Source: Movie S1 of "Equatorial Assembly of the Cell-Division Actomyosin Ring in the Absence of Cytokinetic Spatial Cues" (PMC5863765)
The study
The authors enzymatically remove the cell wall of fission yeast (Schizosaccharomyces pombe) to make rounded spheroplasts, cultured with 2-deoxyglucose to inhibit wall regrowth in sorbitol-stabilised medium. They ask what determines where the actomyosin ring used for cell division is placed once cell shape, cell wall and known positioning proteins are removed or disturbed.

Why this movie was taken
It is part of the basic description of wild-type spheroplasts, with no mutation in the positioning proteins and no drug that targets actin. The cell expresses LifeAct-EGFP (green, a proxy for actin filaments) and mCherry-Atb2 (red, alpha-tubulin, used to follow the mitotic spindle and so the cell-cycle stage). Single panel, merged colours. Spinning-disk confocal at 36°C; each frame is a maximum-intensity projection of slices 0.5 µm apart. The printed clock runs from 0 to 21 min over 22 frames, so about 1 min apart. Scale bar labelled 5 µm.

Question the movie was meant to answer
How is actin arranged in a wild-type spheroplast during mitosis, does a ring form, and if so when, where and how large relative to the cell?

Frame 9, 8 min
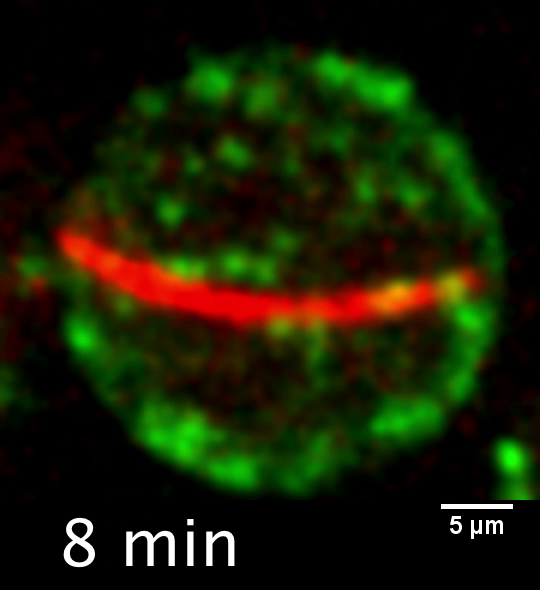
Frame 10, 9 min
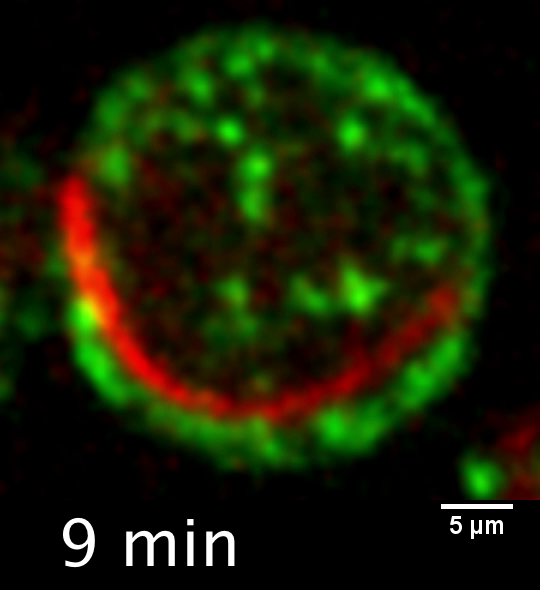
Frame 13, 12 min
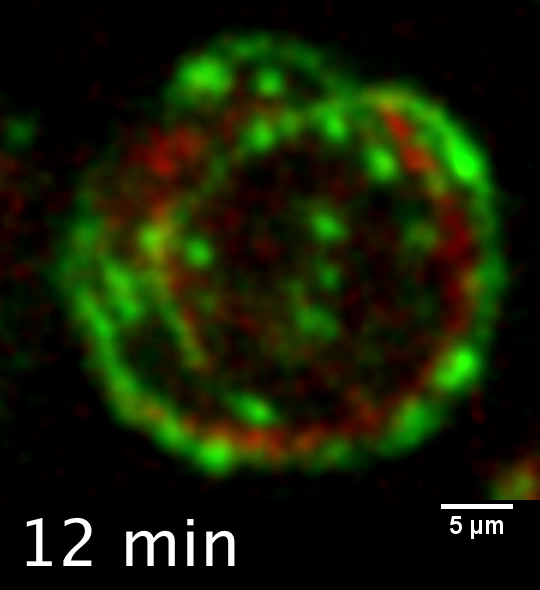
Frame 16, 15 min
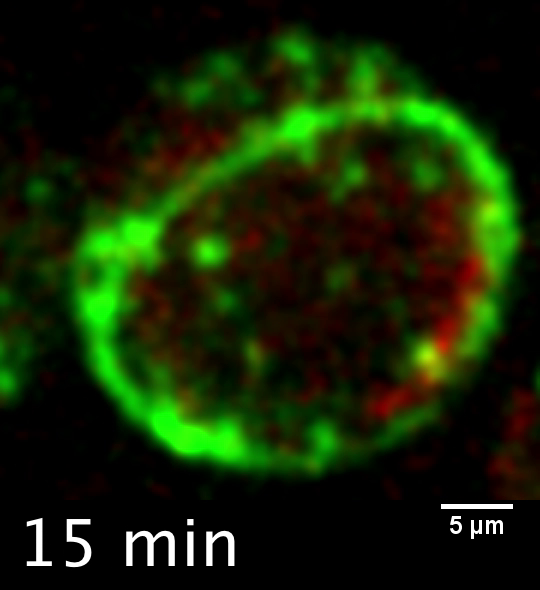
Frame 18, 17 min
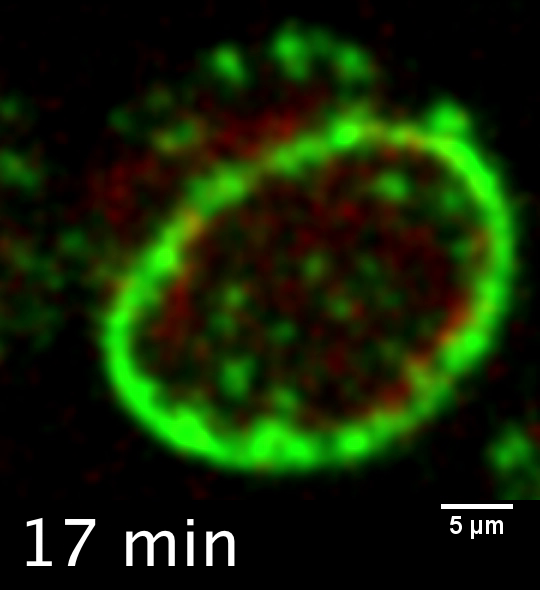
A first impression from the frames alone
The ring partly settles where the spindle had run along the cortex. Seen: the 9 to 11 min tubulin arc follows the lower and lateral cell margin, where LifeAct was already clustered beside it. Much of the 15 to 17 min ring occupies the same projected margin, with tubulin remnants along it. This is unexpected because in walled cells the ring lies across the spindle, not along it. Inference: the spindle could deliver cues, exclude or gather cortical actin by contact, or bend the cortex locally. Alternatively, both stiff bundles may independently seek a near-great-circle path, and both hug the margin in projection. The ring also departs from the spindle path on the lobe side, so the match is incomplete.

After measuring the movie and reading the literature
Ring and bent spindle share only an outline
In one wall-less fission yeast cell the division ring seems to settle where the bent spindle ran, but the overlap is no better than the same ring gives when turned at random in the image, none of five other cells repeats it, and the paper's own angle measurements in mutant cells report no fixed relation between spindle and ring.

The tests that would settle this, 3D planes in many wild-type cells and rings made without a spindle, cannot be run on projected movies. What follows rests on one wild-type cell and five mutant cells.

A fission yeast cell without its wall is nearly a ball. Here the anaphase spindle outgrows the cell, reaching 0.96 of its diameter by frame 9, then bends until most of it lies on the lower and side margin in frames 10-12. A few frames later the actin ring closes and part of it occupies the same projected margin. The first reader saw this correctly.

I find no good evidence that the spindle decided where the ring went. Two large loops on a ball share stretches of outline in projection. About 61-73% of the frame 11-12 spindle lies within a tenth of a radius of the later ring, but turning that ring in the image gives medians of 50-72%; for frame 10 the real match is worse than the rotated one. The test recognises a ring matched with itself one frame later in most, not all, controls. While the spindle touches the cortex, rim actin does not follow it, and the lower-rim bias is there beforehand.

Some measurements lean the other way. The overlap exceeds the median of random great circles, though not their 90th percentile. Spindle path and actin are weakly, not significantly, correlated in frames 15-17. One of two mirror solutions puts the planes about 25-36 degrees apart in frames 10 and 12. The straight spindle lies about 24 degrees from the ring plane, but 41% of random lines would be closer.

Late tubulin does lie with ring actin from frame 13. It is better read as the post-anaphase array, known to grow in the plane of an existing ring, than as spindle debris. That is inference.

None of five other cells repeats the pattern. In the four measured, 4-34% of the spindle lies near the ring; in the compressed cell the ring is closed while the spindle is short and straight. All five lack Mid1 and Tea1 function, so they do not speak directly for wild type.

The paper prints this cell and reports no relation between spindle axis and ring in mutant spheroplasts, explaining placement by actin bundles taking the path of least curvature. Its counts would lean toward perpendicular against a 3D null but not a 2D one.

The finding is most likely ordinary geometry. Users should note that the movie clock seems about half true time and the scale bar several-fold wrong, both inferred.

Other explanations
1. The spindle delivers a cue or gathers cortical actin along its path (about 7%). For: the ring closes after the spindle touches the cortex; late rim correlations are weakly positive. Against: rim actin does not follow the spindle during contact, and the lower-rim bias precedes most of it; 0 of 5 other cells repeat it. Untested: spindle removal.
2. The late tubulin is spindle debris marking the path (about 20% for that part only). More likely it is the post-anaphase microtubule array, known to assemble in the ring plane after the ring forms: patches reappear after the spindle fades and tubulin-actin rim correlation turns positive only from frame 13. Then the ring places the microtubules. Untested: no organiser marker.
3. The spindle deforms or turns the cell and biases where the large circle lies (about 8%). For: the outline is indented at the left near a spindle end in frames 11-12. Against: a lobe or neighbour could equally cause it; no z data.
4. The ring is really placed across the spindle, as in walled cells (about 5% in this cell). Straight spindle to ring plane is 21-25 deg, up to 47 deg with z tilt.

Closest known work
PMC5863765 (source; opened): nearest. Same cell and same question of ring relative to spindle; reports no relation, in mid1-18 tea1-deleted rather than wild-type spheroplasts. What is left as new: only that one wild-type projection looks aligned, which does not beat the rotation null. PMC10047812 (passages opened): in fission yeast, post-anaphase microtubules assemble in the plane of the ring after ring myosin Myp2 arrives; accounts for tubulin lying along a ring; not about ring placement or spheroplasts. PMC1913206 (passages opened): rings can assemble, inefficiently, without nuclei or spindle poles; nothing on orientation. PMC4425460 (abstract only): Mid1 as nucleus-derived placement cue. PMC2953530 (abstract only): nuclear division without spindle microtubules; background.

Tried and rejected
Overlap at 0.10 and 0.15 R: no excess over rotated rings. Rim correlation with circular shifts: none significant in frames 10-18. Plane fits: mirror-ambiguous, poor for spindle f9, f10, f12, failed for ring f14, f22. First cell outlines were too large and were refitted to the rim. Straight-spindle inclination: unremarkable. First tracing in other movies was visual only, then repeated with ring tracing and the rotation null; there the cell circles are approximate, the compressed cell is not round, and mmc3 rings are three to five frames later than the spindle. Saturation: red hardly clips; green clips in late rings (6,560 px in frame 20), which affects intensity more than position. The authors bleach-corrected their movies. Not runnable: 3D planes, more wild-type cells, spindle removal.

